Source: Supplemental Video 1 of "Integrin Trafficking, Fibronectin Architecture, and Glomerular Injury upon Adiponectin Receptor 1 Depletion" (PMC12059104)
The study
The authors examine what AdipoR1 does in podocytes, using human kidney tissue, knockout mice and an immortalized human podocyte line with or without AdipoR1 knockdown.

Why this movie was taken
It belongs to a mechanical stress test. Podocytes differentiated for 10-14 days on glass were put in a flow chamber at 37°C and exposed to fluid flow shear stress of 2 dyne/cm2 for 2 hours. These are probably the control cells, stably expressing a scramble shRNA. Single panel, transmitted light (brightfield microscope, 20x objective), no fluorescent marker. The movie shows frames extracted from a 1-hour live recording; the exact frame interval, the start time within the exposure and the flow direction are not given. No scale bar or clock.

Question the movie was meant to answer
How do podocytes behave under fluid flow, and how far, if at all, do they move?

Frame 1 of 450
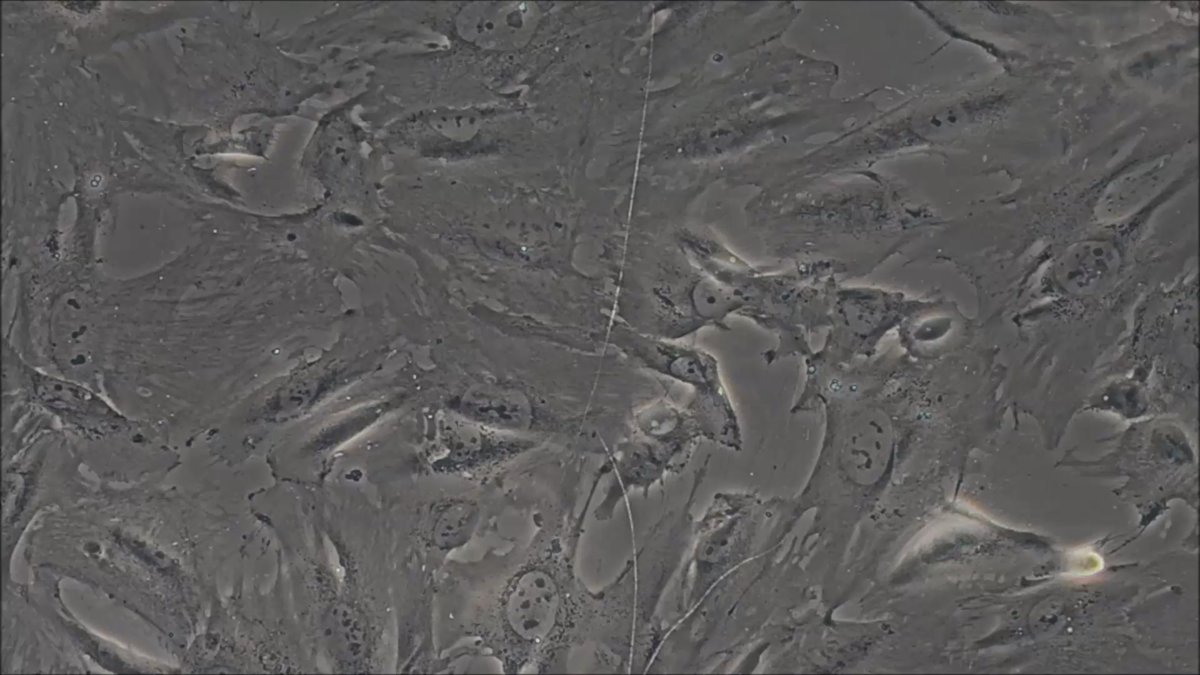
These are cultured human podocytes, the cells that wrap glomerular capillaries and normally resist filtrate flow by anchoring interdigitating foot processes to the basement membrane through integrin adhesions tied to actin. In a dish they form no true foot processes or slit diaphragms, so this assay isolates how well adhesions and cytoskeleton hold a cell on glass under 2 dyne/cm2 of shear. These are probably scramble controls, whose AdipoR1 should be intact.

At the start the podocytes form a nearly confluent sheet of very large, thin, overlapping cells, as expected after differentiation. Their nuclei are oval with several dark nucleoli, surrounded by granules that are probably lysosomes, mitochondria or lipid droplets. Fine parallel striations through many cell bodies suggest actin stress fibres, the tension-bearing cables that end at adhesions. The cells point in varied directions, so the sheet shows no obvious common alignment with flow.

Cell-free gaps interrupt the sheet. Some edges curve smoothly inward between anchor points, as edges under contractile tension do, while others carry short pointed processes. One thicker, bright-edged cell beside the lower gap may be less spread or partly retracted. Because the start time within the exposure is unknown, this may not be an unstressed baseline, and one frame cannot show movement.

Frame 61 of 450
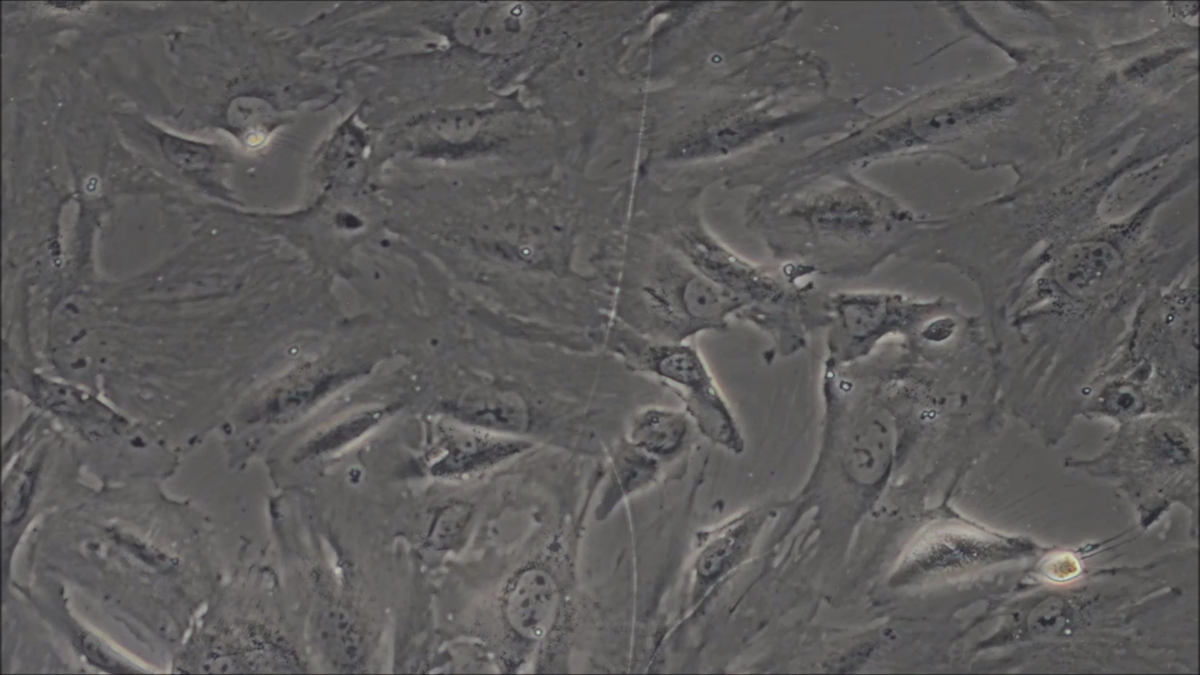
The podocytes keep their anchorage while some edges contract and reshape locally. Most nuclei, including the large ones beside the gaps, hold their places, so the sheet neither slides nor detaches, and no shared direction emerges. Resistance to shear therefore still appears sufficient.

The clearest changes lie along free margins. Two cells on the left side of the central gap lose some of their ragged, spread edges and become more compact, with smoother, tapered outlines, while the large cell opposite draws in a pointed corner and its border straightens. In the upper-left gap, one cell's bright fold gives way, between the recorded images at frames 31 and 46, to a taut concave edge and a small rounded tip. The thick cell's rounded end also draws slightly toward its body, supporting the earlier suggestion of partial retraction. Actomyosin tension overcoming weaker peripheral adhesions would probably explain this, though spontaneous edge turnover could too.

Striations look fainter only as the whole field softens from frame 46, scratches in the glass included, so this is a loss of focus and not evidence of stress-fibre loss.

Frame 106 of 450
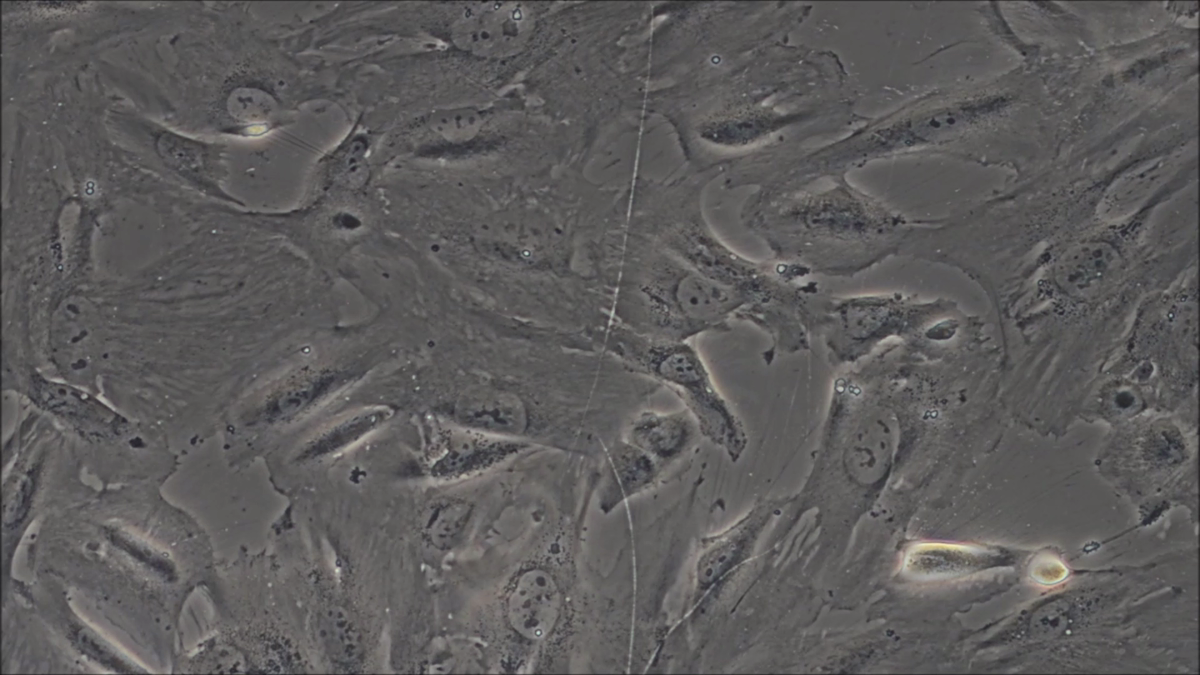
The podocytes keep their positions while their peripheral grip loosens at several places, so gaps open between cells that stay attached. The thick cell beside the lower gap shows this best: it brightens and narrows, then, mostly between frames 91 and 106, loses its tapered rear and its link to the upper margin, becoming a compact wedge. It stays joined to its rounded end, which supports the earlier reading of partial retraction, now clearly progressing.

Elsewhere, the cell above the middle of the sheet shortens and thickens, with a curved gap now visible beside it. The lower-left gap widens, and the large cell bordering the central gap gives up its upper corner. These changes occur at scattered sites with no shared direction, and most nuclei hold still.

Probably actomyosin tension is pulling edges free where adhesions fail, with shear possibly adding load. Fluid drag alone would be expected to bias retraction along the flow, but without a no-flow control, spontaneous contraction cannot be excluded.

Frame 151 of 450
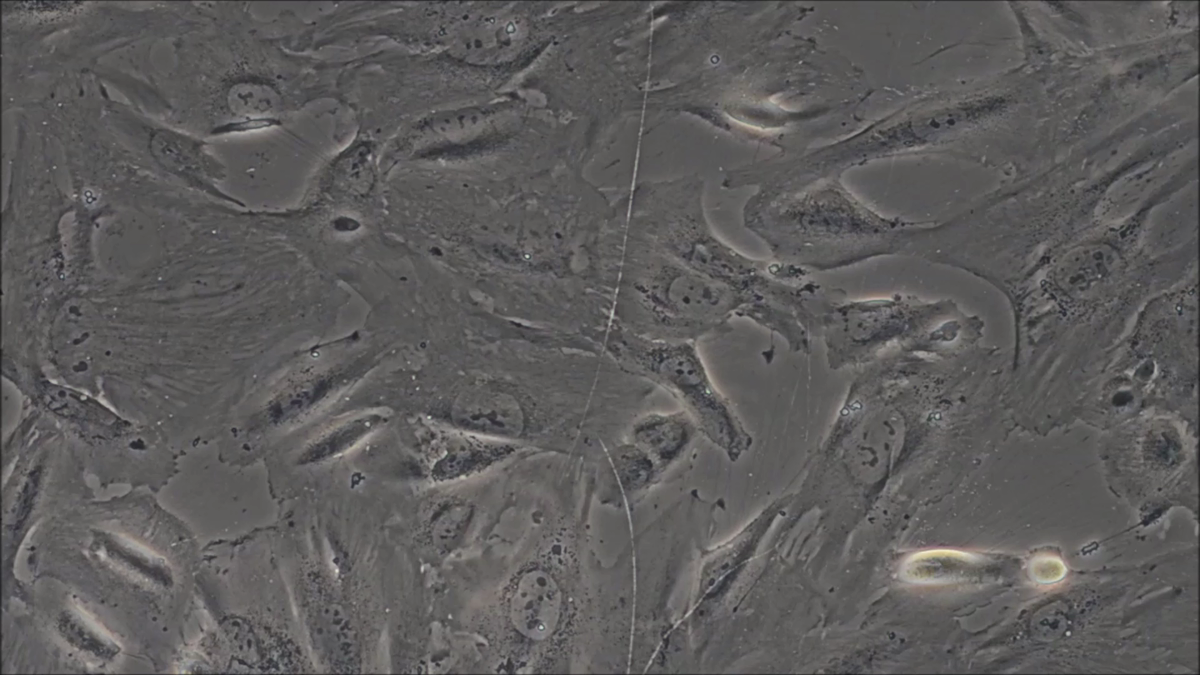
More podocytes give up thin peripheral sheets and gather into thicker bodies, while their core attachments hold. The upper-middle cell beside the curved gap shows this most clearly: it loses its broad lower margin and becomes a bright-edged spindle, with fine strands still reaching into the cleared space, probably retraction fibres tethered to old adhesions. Its thick centre also moves about a third of a nuclear length away from the cleared side. A cell at the lower-left edge contracts similarly. Above the central gap, a cell separates from its lower neighbour along part of their border, and the arched gap over it extends downward.

Nuclei elsewhere stay almost in place and no common drift appears, so individual adhesions seem to fail before whole-cell anchorage. The wedge-shaped cell stays thick and joined to its rounded end, without detaching.

Distant cells appear to change together only because each recorded image is held for 15 frames. If the images span the hour evenly, they are about two minutes apart, so neither this synchrony nor the abruptness in my earlier notes is biological timing. Contractile tension plus shear remains plausible, but their shares cannot be separated.

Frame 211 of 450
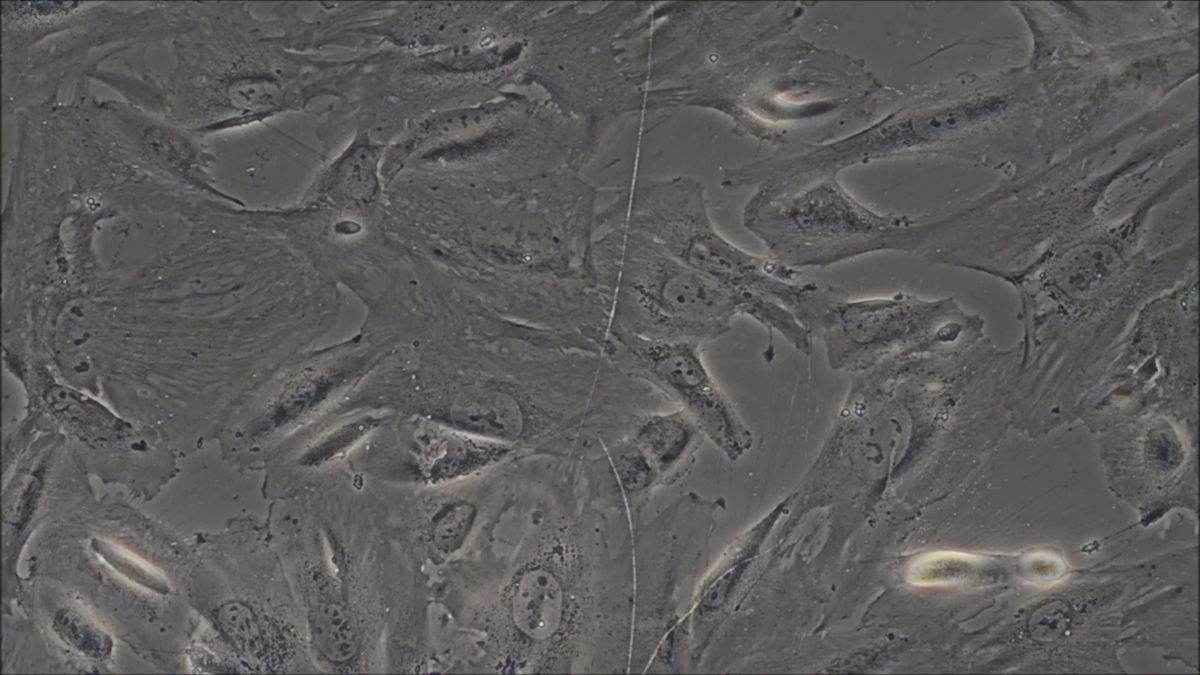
The podocytes keep remodelling in place, and some free edges now move both ways instead of only retracting. Around the lower-left gap, the cell on the lower margin raises an irregular fold that shifts and then disappears as the border is redrawn, probably membrane ruffling driven by actin turnover. The gap ends about the same size, so its earlier widening has stalled.

Contraction continues in single cells. The spindle-shaped cell below that gap becomes a brighter, sharper lens. The upper-middle cell gathers into a compact body while a thin, ragged sheet still surrounds part of it, and its centre has now moved more than half a nuclear length since frame 106. Such cells probably thicken centrally while peripheral adhesions hold. The wedge-shaped cell and its rounded end now look like two thick lobes of more similar size, still joined. Cytoplasm may be shifting between them, but they could be two touching cells, so my single-cell reading is uncertain.

Most nuclei stay put, but one large nucleus near the upper edge has moved about a third of its length since frame 106, roughly opposite to the upper-middle cell. Without a common drift, these podocytes mainly change shape, and the few that move do so individually.

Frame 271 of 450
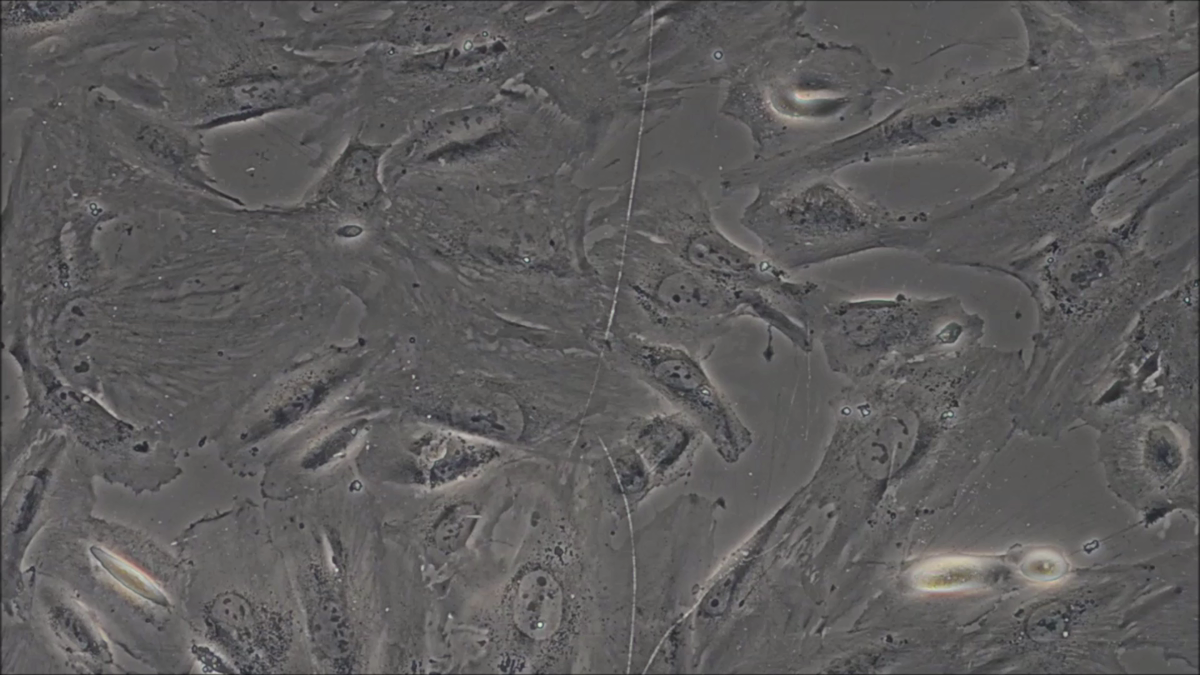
The podocytes continue to remodel at their margins, and most keep their places. The thick upper-middle cell shows this best. It withdraws the tapered process joining it to the central sheet, mostly by frame 241, leaving a short, lobed margin and opening clear glass between them. Its thick centre moves a further quarter of a nuclear length away from the withdrawn side but keeps a ragged sheet around it. This continues a move that began as the cell lost its lower margin near frame 106 and now totals most of a nuclear length, so release of the process did not start it. Loss of adhesion on one side probably lets actomyosin tension rebalance the cell toward its remaining anchors, so the shift need not mean crawling or being pushed by flow.

The lower-left gap extends beneath its ragged upper neighbour, so the stall noted earlier was only a pause there. A thin strand along the arched gap's far side is also withdrawn, leaving a smoother curved edge.

The two joined thick lobes change little, and most nuclei stay put: strong rounding has not led to detachment. The scattered retractions still show no common direction, favouring local adhesion turnover over bulk displacement by shear.

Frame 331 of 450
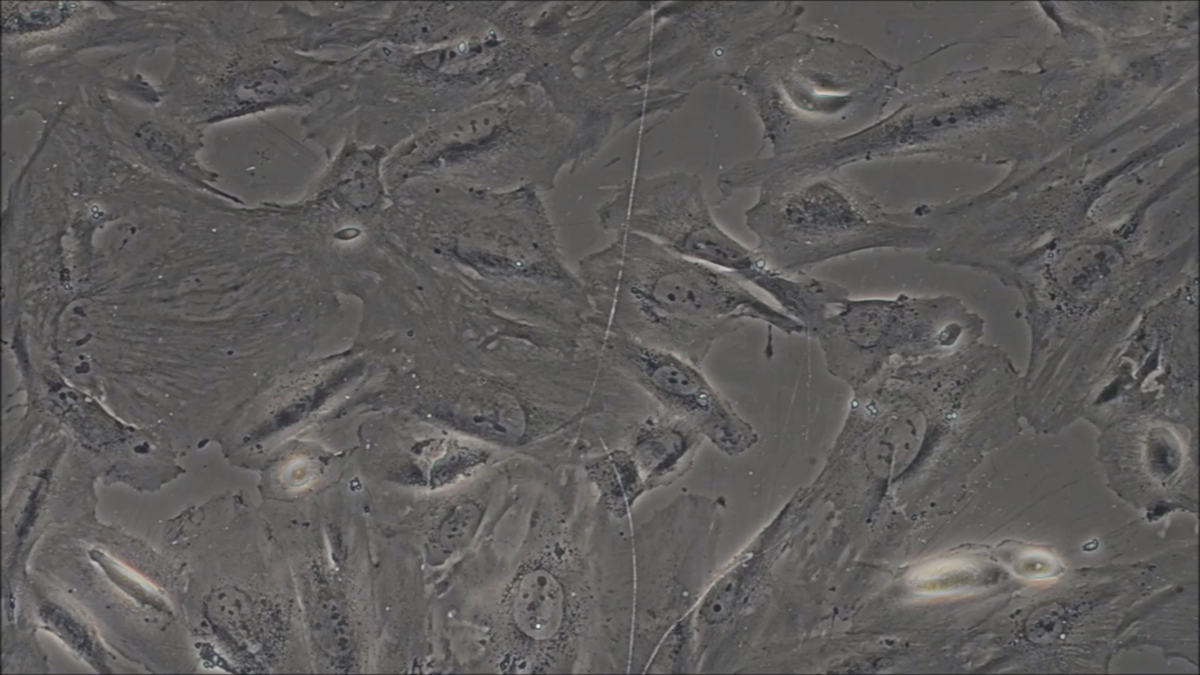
One more podocyte now gives up most of its spread shape. The elongated cell at the right end of the lower-left gap rounds into a bright, ring-like body, mostly between frames 321 and 331. A thin apron still surrounds it, so it has thickened without visibly detaching. Loss of peripheral grip under cortical actomyosin tension is likely. Early detachment or mitotic rounding is also possible, though division would be unusual in differentiated podocytes and no chromosomes are visible.

The central sheet also splits further between frames 291 and 301. One cell's margin pulls back, extending the upper gap downward, while a bright, taut ridge forms along the border between two neighbouring cells, probably where a released edge has bunched up.

The thick upper-middle cell keeps losing sheet on its withdrawn side while membrane spreads on the opposite side, but its body now moves only a little and has almost stopped by frame 316. Slowing after the process was released fits a cell settling onto its remaining anchors better than sustained crawling, though the new membrane keeps slow crawling possible. Most nuclei still hold their places.

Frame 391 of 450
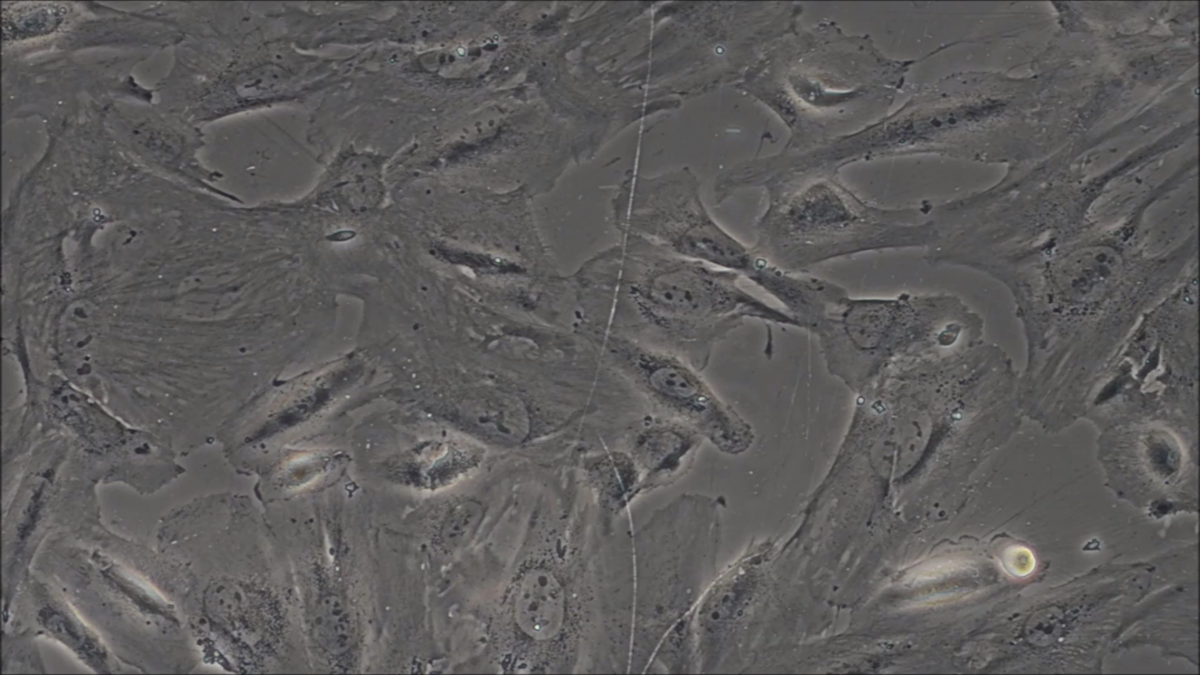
Rounding begins to reverse in some podocytes, which rebuild contact with the glass while one goes further. The ring-like cell beside the lower-left gap stays round until about frame 361, then lengthens gradually into an oval by frame 391, without dividing. This weakens the mitotic and early-detachment readings. The spindle-shaped cell below that gap also becomes less bright and probably thinner, while a neighbour's folded border smooths into a broad, rounded lamella that advances slightly into the gap, as renewed actin-driven spreading would.

Near the lower gap, the smaller thick lobe tightens by frame 351 into a compact sphere, with a small bulge at first, as the larger lobe flattens. These opposite changes favour two touching cells over one. The sphere could be severely retracted or dying. It shifts toward the larger lobe as it rounds, but stays attached under flow. In the central sheet, another cell thickens and opens a slit beside itself.

Brief streaks from drifting particles suggest flow along the field's long axis, in an unknown sense. The cells neither align with it nor drift together along it.

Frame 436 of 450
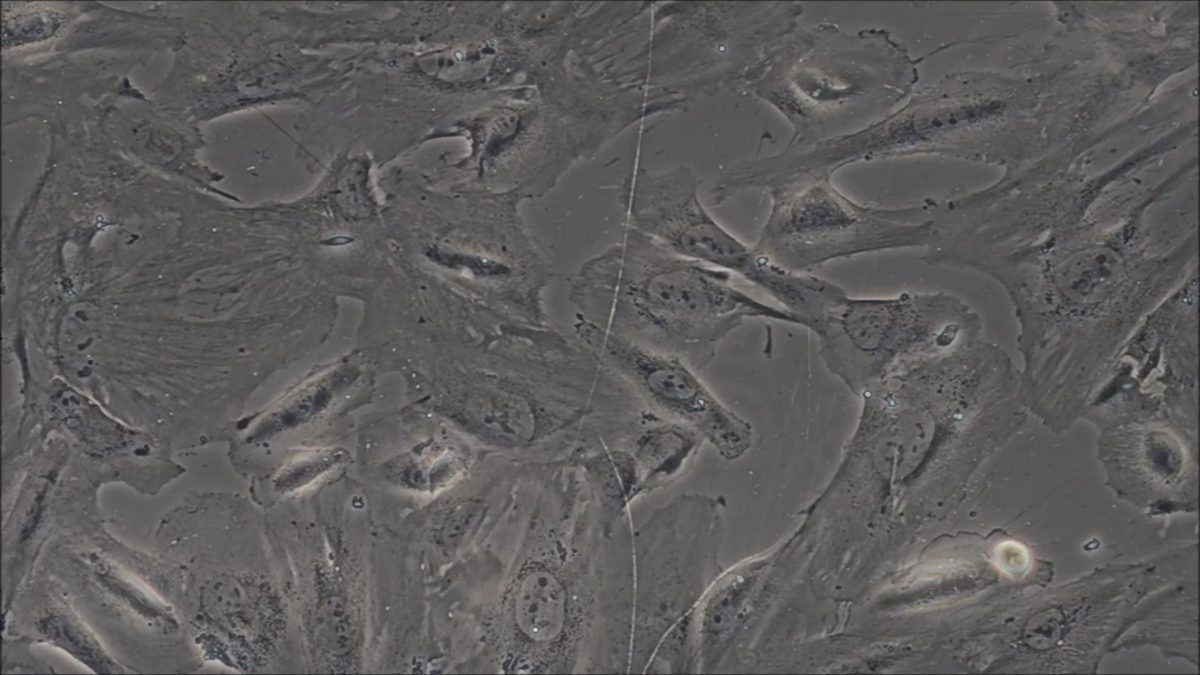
The podocytes keep opening the sheet at weak borders while others respread, so contact is lost and rebuilt side by side. The newest break lies between the upper-left and upper gaps: between frames 421 and 436, two neighbours part and a clear space opens. The cell nearer the upper gap gathers into a thicker, darker body, and bright folds mark the margins of both. Withdrawal on opposite sides suggests their shared contact was under tension and gave way, rather than flow pushing one cell aside. The upper gap also extends downward toward the central gap, exposing a neighbour's tapered tail.

Near the lower gap, the large thick lobe flattens further as a thin, scalloped lamella advances slightly beside it. The sphere broadens a little but keeps its bright rim, so it may be starting to relax, yet a dying cell is not excluded. The former ring-like cell continues to lengthen and is again a bright-edged spindle by frame 421, so its rounding was reversible.

Most nuclei still hold their places, so local adhesion failure has not become cell loss.

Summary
Podocytes resist flow through adhesions that tie the actin cytoskeleton to the substrate, so their shape reflects a balance between that grip and actomyosin tension. Forces and adhesions are inferred here, since nothing is labelled. At frame 1 the cells form a thin, nearly confluent sheet with a few gaps. By frame 61 ragged free edges become smoother and tauter. Through frames 91-151 cells withdraw thin margins and thicken, most clearly the wedge beside the lower gap and the upper-middle cell, and the gaps widen. From about frame 151 ruffling, spreading and retraction occur together. The upper-middle cell moves as it loses its margin, drops its tapered process by frame 241 and nearly stops by 316. Near frame 331 a cell by the lower-left gap rounds, then re-elongates gradually between frames 361 and 421. Between frames 421 and 436 two neighbours part, adding a new space. Most cells stay anchored throughout. The file holds 30 recorded images, each for 15 frames. If they span the hour evenly, they are about two minutes apart, but the interval is not stated.

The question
These podocytes remain attached and mostly in place while continually remodelling their edges. Relative to scratches in the glass, eight of eleven nuclei followed from start to end moved by no more than about a third of a nuclear length. Three others moved roughly two thirds of their own length, two toward one end of the field and one mainly that way but also sideways. The upper-middle cell moved about one nuclear length the opposite way, and the sphere near the lower gap about one length in the same direction as those three. I saw no clear cell loss or common drift along the flow axis. Other work reports ruffling, lamellipodia and more motility in cultured podocytes under shear (PMC7408282), which would fit the edge activity seen here. The movie answers the question partly: it shows limited travel and extensive shape change, but lacks a scale, confirmed identity, start time, flow direction and no-flow control. It cannot show that shear causes the retraction, or what AdipoR1 contributes.

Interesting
First, rounding is reversible: the cell beside the lower-left gap is a ring at frames 331-361, oval at 391 and a spindle by 421. This could be a transient contractile pulse with adhesions retained. I am fairly sure of the shape change, but not its cause. Imaging actin and paxillin with and without a ROCK inhibitor would test it.

Second, the joined thick lobes change in opposite ways: one flattens and spreads while the other becomes a sphere (frames 211-436). They are probably two touching cells, perhaps with unequal adhesion, but one cell redistributing cytoplasm remains possible. Membrane and nuclear labels would decide, and a viability dye would test for death.

Third, the upper-middle cell covers most of its travel between frames 106 and 271, while it loses margin and process on one side, then almost stops. This could be contraction toward its remaining anchors rather than sustained crawling or drag. I am confident of the slowing, less so of the cause, and part of the early shift reflects its thickening. Tracking the nucleus and paxillin, and repeating with flow reversed, would separate these.

